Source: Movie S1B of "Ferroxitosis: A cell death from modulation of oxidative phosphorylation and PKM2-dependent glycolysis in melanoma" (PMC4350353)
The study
The authors treat cultured human melanoma cell lines with menadione, a redox cycling vitamin K metabolite, and test how it affects viability, mitochondria and energy metabolism, and what part iron, oxygen and glycolysis play.

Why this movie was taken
It is one of four live recordings (two melanoma lines, MEL526 and MEL103, each with vehicle or menadione) made to follow mitochondrial membrane potential. Cells were pretreated for one hour, then imaged live for two hours in the presence of TMRM (red), a dye that accumulates in mitochondria according to their membrane potential. This file is probably MEL526 (BRAF V600E) with menadione, judged from file order only; there are no labels in the frames, so line and treatment are not certain. Single panel, one channel, 41 frames; about 3 min apart if they evenly span the two hours. The menadione dose and scale are not given.

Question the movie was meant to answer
Does the TMRM signal in the cells' mitochondria change over the recording, and if so how?

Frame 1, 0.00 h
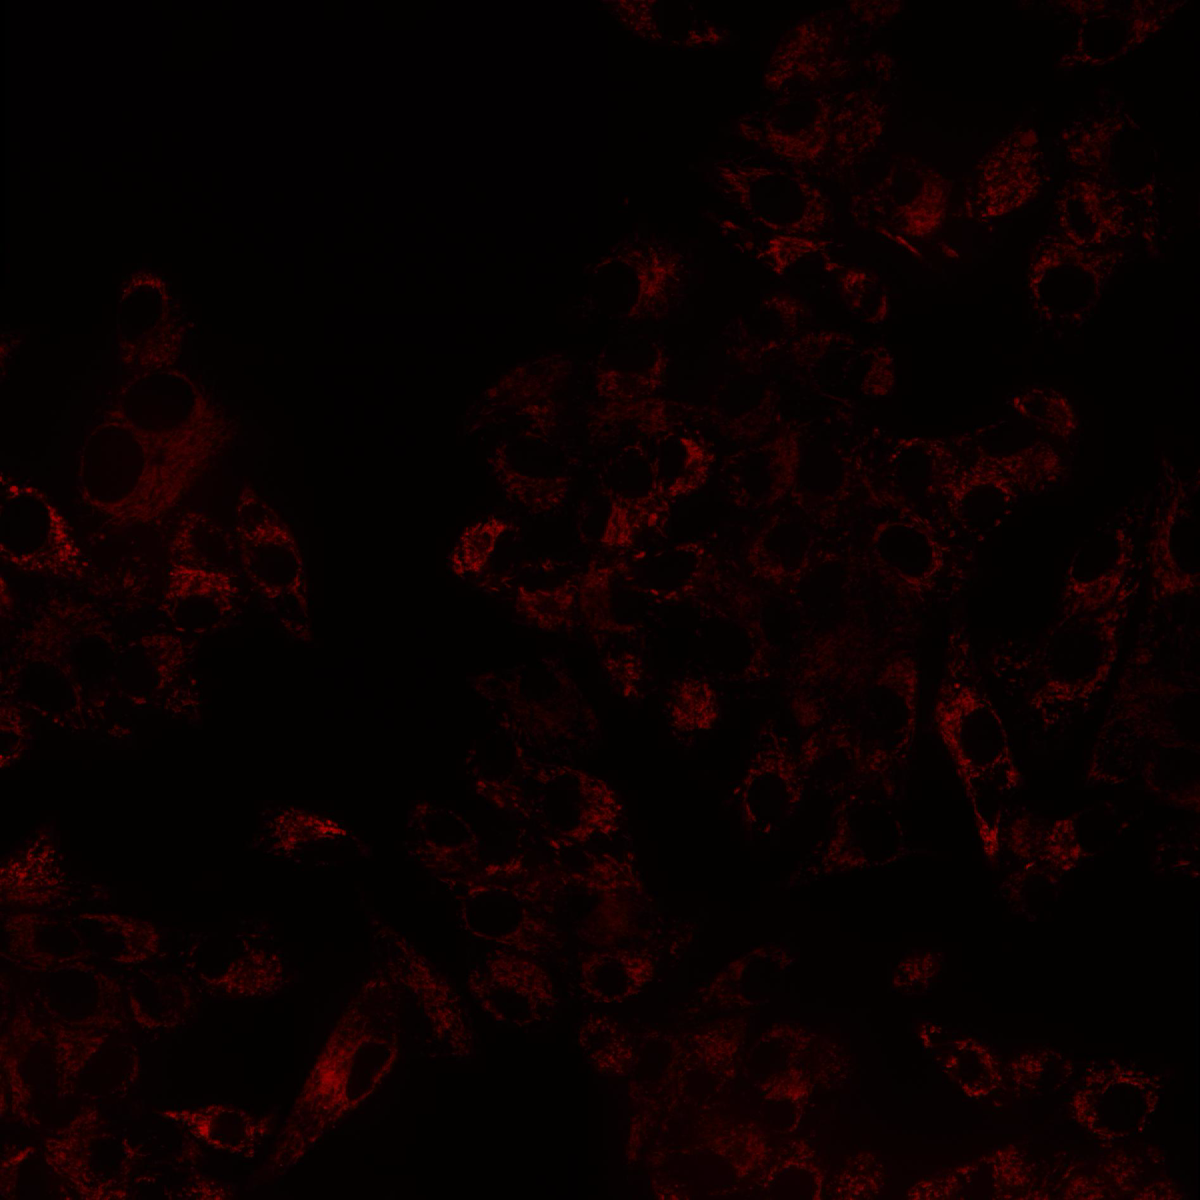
These human melanoma cells maintain a voltage across the inner mitochondrial membrane, inside negative, by pumping protons as electrons pass down the respiratory chain. ATP synthase normally spends that gradient to make ATP, but it can run backwards on glycolytic ATP and sustain the voltage when respiration falters. TMRM, a permeant cation, gathers in the matrix in proportion to this potential. Menadione, if this is the treated dish, takes single electrons from cellular flavoenzymes and passes them to oxygen, producing superoxide. The experiment asks whether that load alters the potential.

After an hour of pretreatment, most cells still hold polarised mitochondria: TMRM sits in granules and short threads packed around nuclei that exclude it, in spread cells that mostly lie in patches with a few spindle-shaped ones. Their retention varies widely, from bright perinuclear clusters to neighbours that are barely visible, probably reflecting differences in potential, mitochondrial content, dye loading and focal depth. A few cells, including a large one or adjoining pair with two nuclei, show a smoother cytoplasmic haze, which could mean partly depolarised mitochondria releasing dye, or simply a dense, unresolved network. Without an untreated baseline, this frame cannot show whether the potential has already shifted; each cell's later signal must be compared with this one.

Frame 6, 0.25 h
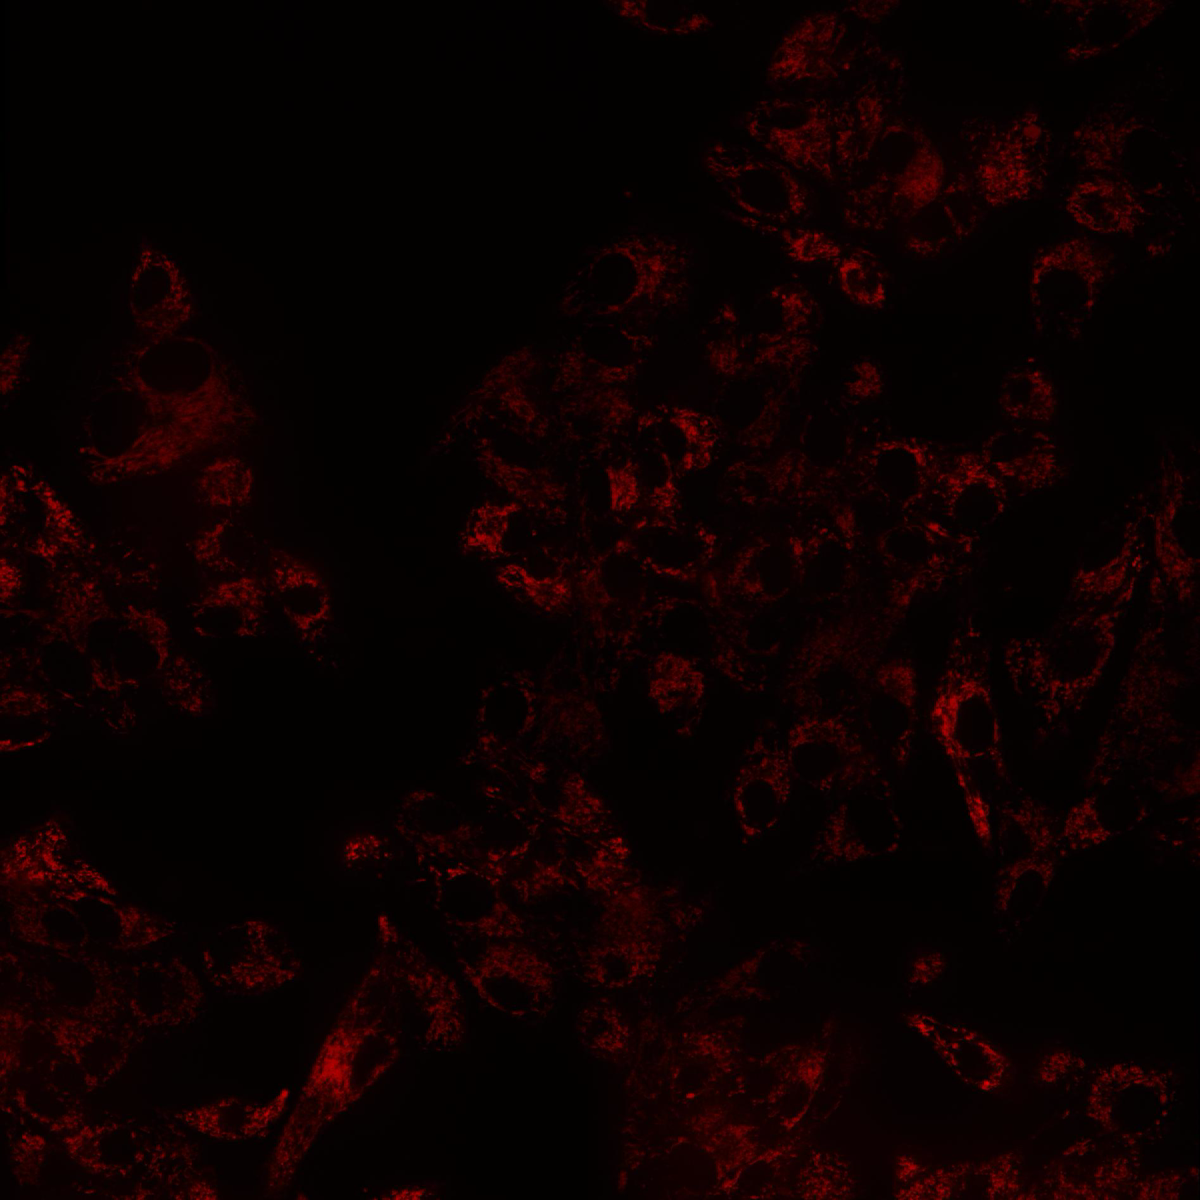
The mitochondria hold their potential over these first fifteen minutes and take up more TMRM: the dye signal over the field rises by about a third, still in granules and threads around dark nuclei, and no cell visibly loses it into an even cytoplasmic haze. The gain is steady at first, and about half arrives in a single step between 0.20 and 0.25 h. The companion recordings of both lines jump at almost the same time, so handling or imaging probably caused the step, while continued dye loading or modest hyperpolarisation could drive the slower climb. If this is the menadione dish, any redox load has not collapsed the gradient. The large binucleate cell or pair now shows fine threads within its haze, favouring a dense polarised network over released dye.

The cells also begin to remodel. A lone cell in the gap beside the central patch keeps its mitochondria elongated along a process pointing to its neighbours until 0.15 h, then within about three minutes gathers them into a compact cluster at the end nearest the patch, probably as actomyosin pulls in its rear. Such contraction suggests that its ATP supply is still adequate, whether from respiration or glycolysis.

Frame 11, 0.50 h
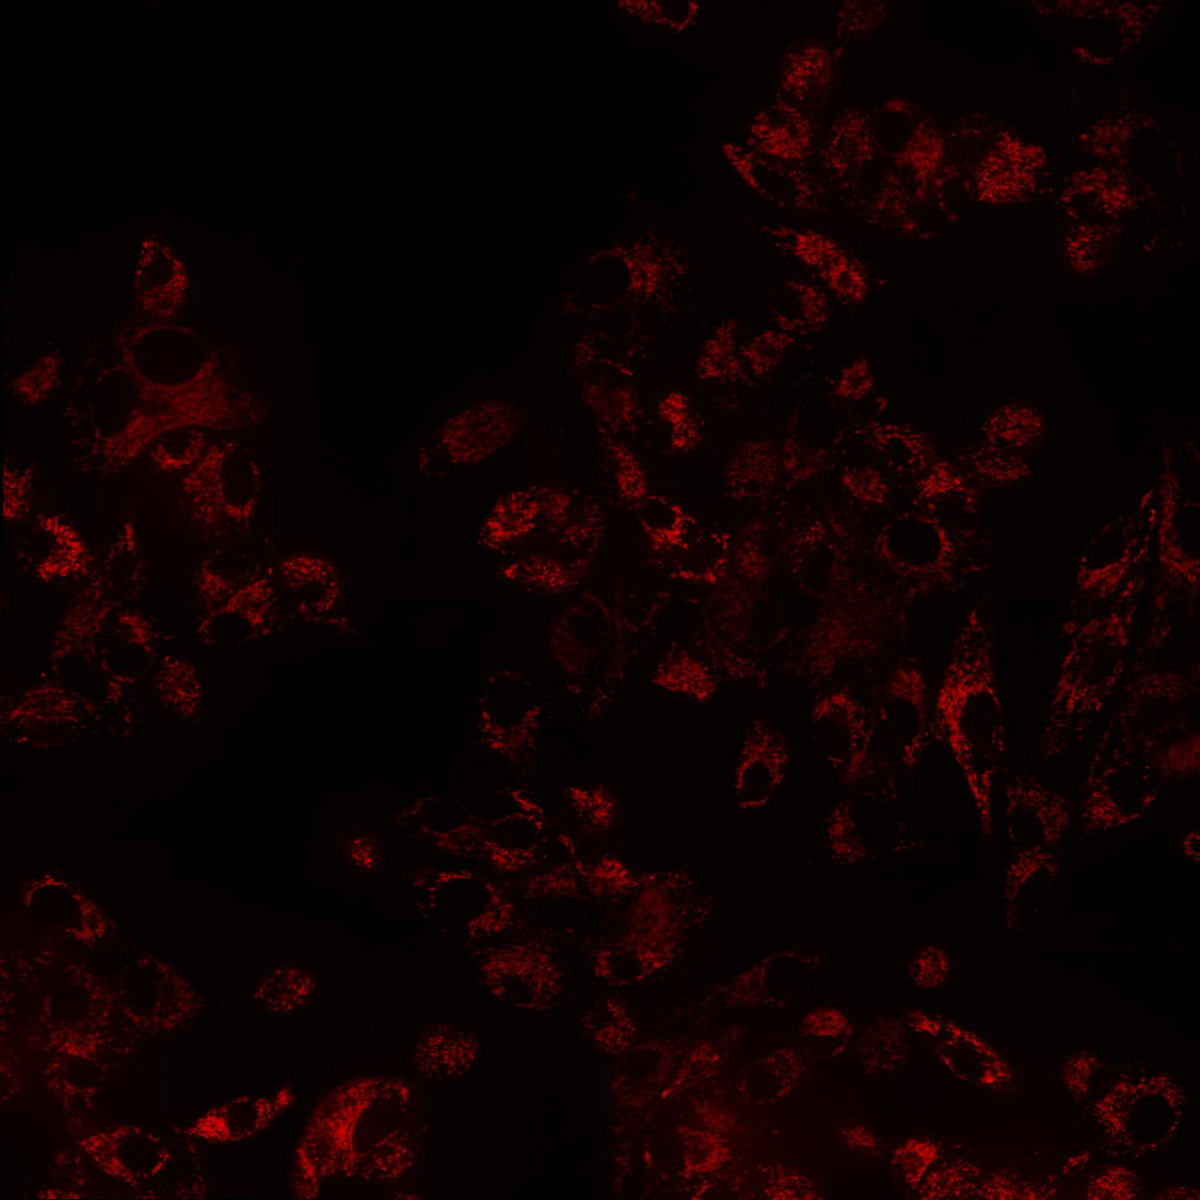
The cells are pulling in their edges while their mitochondria stay polarised. Across the patches, spread cells draw their mitochondria into compact, rounded clusters and gaps open between neighbours; the lower lobe of the central patch separates, and a dim cell with a ring of mitochondria around its nucleus is left standing in the new gap. The large spindle cell at the lower edge loses its long process within about six minutes and shortens into a broad, curved body. A pale elongated neighbour rounds up beside it inside about three minutes, while another shrinks more gradually. The response is uneven, since spindle cells on the opposite side stay elongated with threadlike mitochondria.

Actomyosin contraction with loosening adhesions probably drives this. The companion dish of the same line, probably vehicle, contracts at the same time and more strongly, losing about a quarter of its covered area against less than a tenth here. Menadione is therefore not needed to explain it; handling or light is more likely.

TMRM remains granular and its signal climbs a further sixth or so, with no general release into the cytoplasm, so contraction comes without visible loss of potential. Crowding may contribute to the brighter clusters. The lone cell beside the patch has stopped advancing and shrunk into a small ball.

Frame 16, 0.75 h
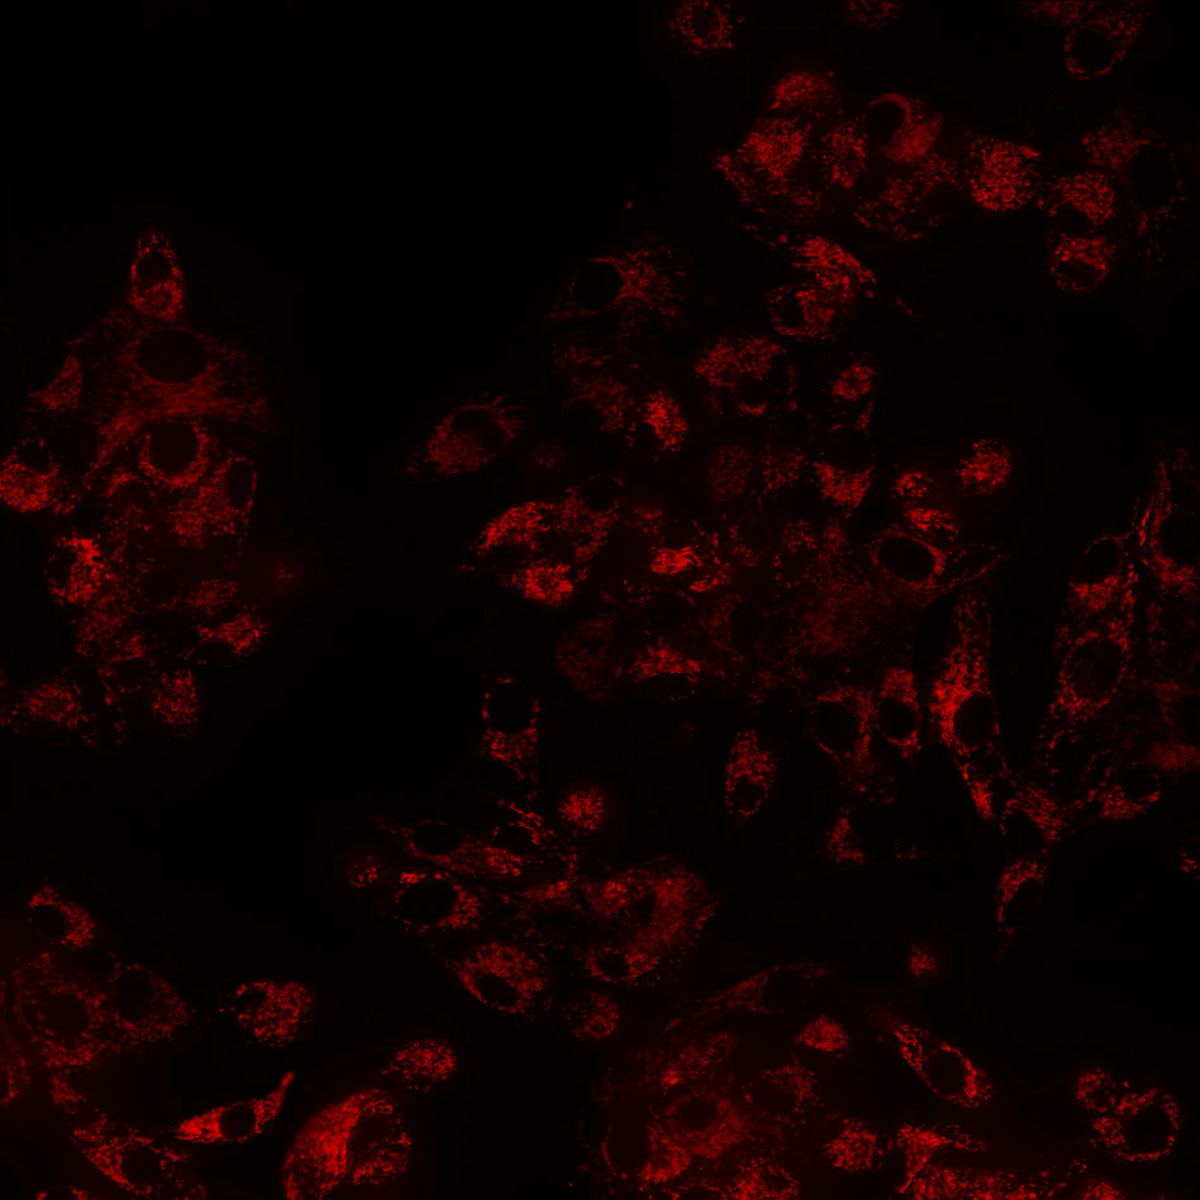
The mitochondria still hold their potential and keep taking up TMRM, while the cells reshape rather than steadily round up. The dye signal grows by nearly a fifth although the area the cells cover stays constant, so crowding alone cannot explain the rise; continued loading or a modest gain in potential could. It remains in sharp granules and threads around dark nuclei, and no group of cells releases it into the cytoplasm.

Some cells continue to contract: one at the free edge of the left-hand patch draws inward and compacts. Others loosen. The small round cell in the gap beside the lower-left patch gradually spreads its mitochondria and begins to uncover its nucleus, and the tall spindle cell beside the central patch broadens at one end while its mitochondria fan out. The dim cell in the gap keeps a process filled with mitochondria pointing to the separated lower lobe. Much of the retraction therefore looks reversible. That turnover needs ATP, so the supply is probably adequate, although TMRM cannot separate respiration from glycolysis, or from ATP synthase running in reverse.

The lone cell that rounded up early drifts against the edge of the lower lobe and dims only at the end, with its granules still distinct, so thinning or a focal shift could explain it as well as depolarisation.

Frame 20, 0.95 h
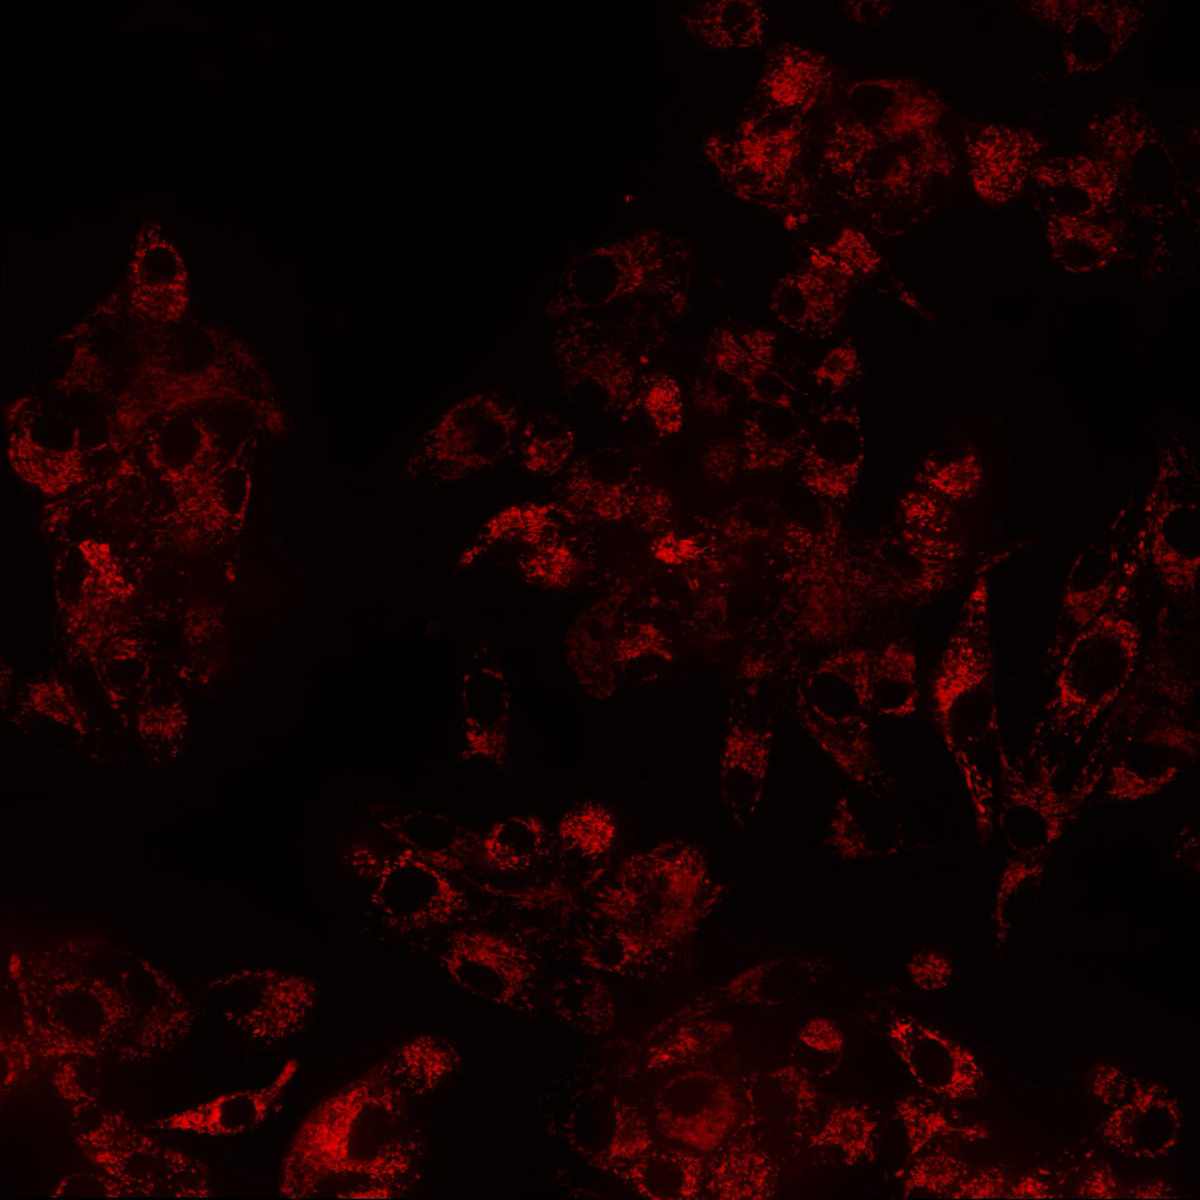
Nearly an hour in, the mitochondria remain polarised; their TMRM signal rises by about another tenth and has now doubled since the start. The clearest change is movement by cells that hold the dye. Below the central patch, an oval cell steadily lengthens, its nucleus sitting toward the far end as mitochondria string out toward the patch. A neighbour extends a tail filled with mitochondria, and the tall spindle cell narrows again, with granules lined up along its lower process. Microtubule motors probably carry the mitochondria into these extensions. The dim cell in the gap does the reverse: from about 0.90 h it draws its mitochondria back toward its nucleus and pulls away from the lower lobe, leaving a thin, faint thread behind. At the patch's outer edge, a round cell and its neighbours gather into one column while a ring of mitochondria around an adjacent nucleus narrows and is lost, probably because that cell is shifted or overlain.

A faint smudge at the patch's inner margin gradually resolves into granular mitochondria around a nucleus, so some dim cells were probably out of focus rather than depolarised. The large curved cell at the lower edge brightens and looks smoother, but crowding could explain that as well as dye redistribution. If this is the menadione dish, the potential is still withstanding the redox load.

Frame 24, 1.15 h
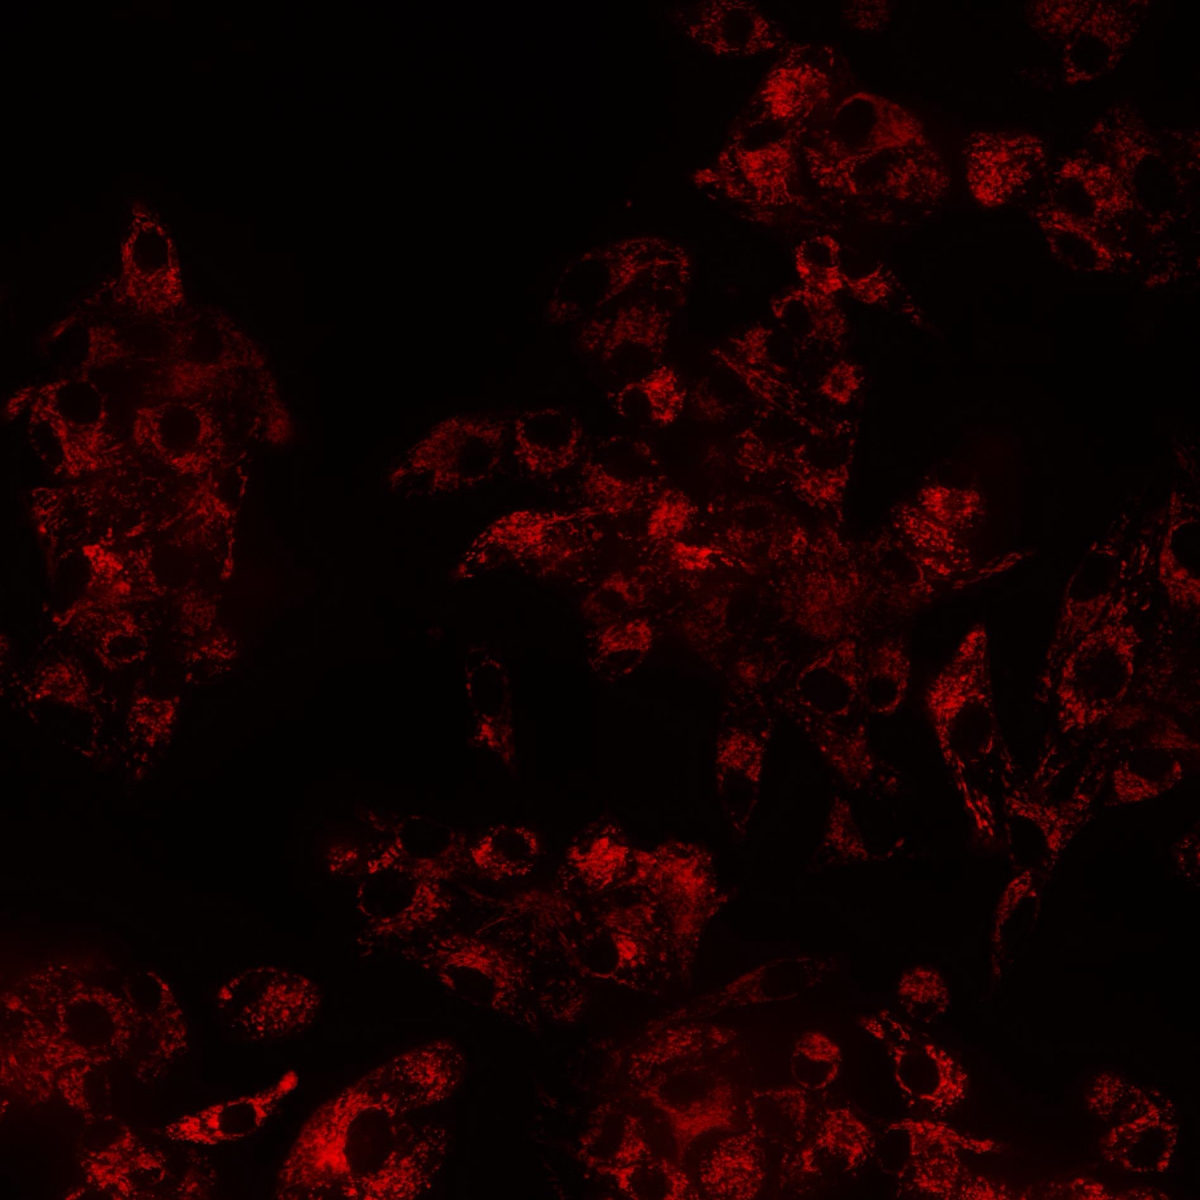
The mitochondria keep their potential past the hour, with TMRM still rising but more slowly, by about a twentieth, while several crowded cells spread or lengthen again. At the central patch's free margin, one cell stretches its paired mitochondrial clusters into parallel threads running into the patch. Just above it, a compact cell opens into a ring of mitochondria around a clear nucleus, probably by flattening, though rotation or a focus shift could add to this. Threads running the length of the cell suggest transport along microtubules and argue against widespread fragmentation there.

Contraction continues alongside this. A pale, smooth lobe at the patch's lower edge largely withdraws within about three minutes, and the small cell beside it, until now a cap of bright granules, shows its nucleus. That loss of signal is therefore better explained by retraction than depolarisation. The tall spindle cell also shortens at its upper end, yet keeps polarised threads below. The dim cell in the gap stays narrow, its mitochondria gathered beside the nucleus and the faint thread still pointing to the lower lobe; its granules remain distinct, so weak labelling does not mean collapse.

